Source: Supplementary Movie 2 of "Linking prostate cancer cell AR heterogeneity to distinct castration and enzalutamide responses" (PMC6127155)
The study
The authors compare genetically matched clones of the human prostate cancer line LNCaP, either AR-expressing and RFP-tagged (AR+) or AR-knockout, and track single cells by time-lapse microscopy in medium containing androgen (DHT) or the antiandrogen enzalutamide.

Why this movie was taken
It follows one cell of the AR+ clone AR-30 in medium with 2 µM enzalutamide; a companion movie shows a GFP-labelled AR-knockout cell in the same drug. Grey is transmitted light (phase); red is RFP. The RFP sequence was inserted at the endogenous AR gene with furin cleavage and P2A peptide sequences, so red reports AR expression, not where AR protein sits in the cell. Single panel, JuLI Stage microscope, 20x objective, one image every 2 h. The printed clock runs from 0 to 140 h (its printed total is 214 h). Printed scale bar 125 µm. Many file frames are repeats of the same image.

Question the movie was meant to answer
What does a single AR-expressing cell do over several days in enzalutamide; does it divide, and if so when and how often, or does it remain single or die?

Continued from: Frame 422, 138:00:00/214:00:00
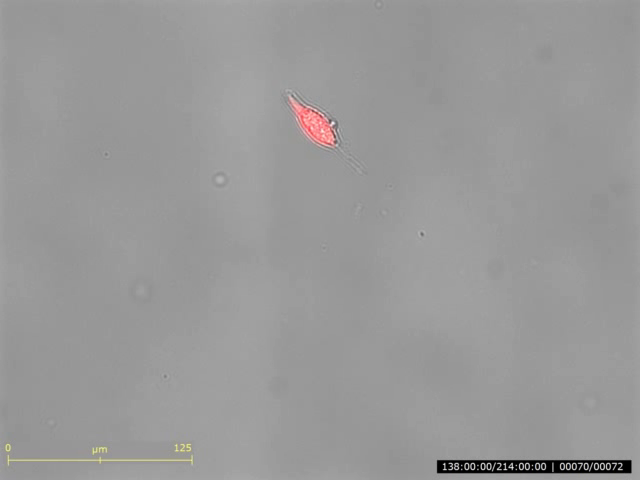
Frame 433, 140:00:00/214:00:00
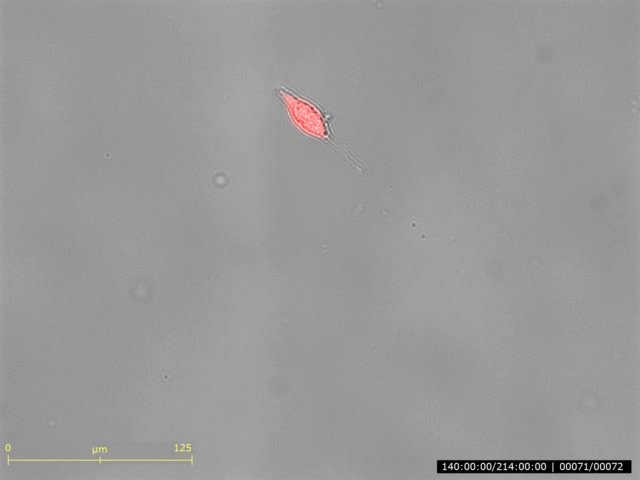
The cell has turned its internal redistribution into real migration. Its front tip now advances about 7 µm in 2 h, after gaining only about 3 µm over the previous 6 h, and the body follows by about 8 µm. The rear tip still does not move, so the pale thread lengthens from about 25 to 35 µm and the whole cell to about 81 µm. Probably new actin protrusion and adhesions at the front give contractility something to pull against while the tail stays stuck, as before the release at 66 h. A small bright bead near the thread's tip may be cytoplasm pooled there under tension. The flank knob moves about 6 µm, again travelling with the cell.

RFP stays strong, so the AR-locus reporter has lasted 140 h in enzalutamide, whatever AR's activity. The cell is alive, motile and still single. No division was seen, favouring prolonged arrest over death, although failed mitosis during the two roundings is not excluded and one cell cannot speak for the clone.

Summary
In LNCaP cells, DHT-bound AR supports entry into the cell cycle. Enzalutamide blocks AR signalling but leaves the AR gene in place, so RFP can report AR-locus expression without showing AR activity. This cell began as a weakly RFP-positive spindle, rounded by 4 h and stayed mostly round to 18 h. It spread and moved about 32 µm by 20 h, was a ball again at its old site at 22 h, and swung back and forth until it stayed spread, as one cell, from 34 h. RFP dipped whenever the cell flattened early on, but from 44 h it climbed, rising more slowly after about 66 h. From 58 h the cell crawled away from an anchored tail, reached about 125 µm in length at 64 h, and freed the tail by 66 h. It then reversed twice (70–74 h), stretched between two gripping ends until one failed at 80 h, and rounded again at 84 h, re-spreading by 86 h. It next stayed largely in place, shifting its contents between fixed ends from 108 h, and its front was advancing again by 140 h. Probably adhesion at both poles, actin protrusion and actomyosin contraction drove these changes.

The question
This cell did not visibly divide or die; it remained single, attached and motile for 140 h in enzalutamide. Every image from 0 to 140 h shows one intact RFP-positive cell, including those after each rounding (20, 24–34 and 86 h). In the companion movie the AR-knockout cell in the same drug divided by about 8 h and its lineage made four cells by about 56 h, so the culture conditions allow division. Another AR-30 cell in enzalutamide (a further companion movie) also stayed undivided, rounded, re-spread, rounded again and died, so this cell's survival is not the clone's only fate. The movie answers clearly for visible division and survival to 140 h, but only partly for mechanism. Its length, well beyond a usual LNCaP cycle, favours arrest; in other work enzalutamide induces senescence in LNCaP cells [PMC7335377], but nothing here reports that state. Nuclei are unresolved, so mitotic slippage or failed cytokinesis remains possible. Nothing after 140 h is shown, and without DHT-treated cells one cell cannot establish that enzalutamide caused the arrest.

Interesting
First, RFP is much stronger in the 104 h spindle than in the broadly similar 0 h spindle, and it rose by about a third from 52 to 58 h with little change in body shape, so thickness alone cannot explain the rise. Stable RFP may accumulate without dilution by division, or AR expression may increase; androgen depletion raises AR protein in LNCaP cells, although chronic enzalutamide lowered it [PMC4747202]. In the knockout movie GFP per cell stayed roughly level while the cells multiplied to four, then rose severalfold with no further division seen. That fits loss of dilution, which needs no change in AR, though imaging drift is not excluded. I am moderately sure of accumulation and unsure of its cause. Integrated RFP from raw images, AR mRNA and RFP turnover measurements would separate these.

Second, two rounding episodes (4–22 h, interrupted at 20 h, and 84 h) ended in one re-spread cell. Points drawn out at 10 h and the swings at 20–32 h favour adhesion loss over abortive mitosis for the first. The 84 h rounding is as brief as the knockout cell's mitosis, and that cell also re-spread with a knobby rim, so slippage or failed cytokinesis is harder to dismiss there; confidence is low. A histone reporter, a FUCCI cell-cycle reporter and DNA content, imaged every few minutes, would decide.

Third, already from 20 h, and again from 58 h, the cell mostly shuttled along one axis, leaving remnants at released tips at 66 and 80 h. Isolated epithelial cells on adhesive lines can oscillate because they deposit fibronectin and laminin that draw them back [PMC8257581]; whether this cell does so is speculative. Fibronectin and integrin staining, with fresh versus cell-conditioned substrate, would test it, and DHT-treated cells would show whether enzalutamide matters.

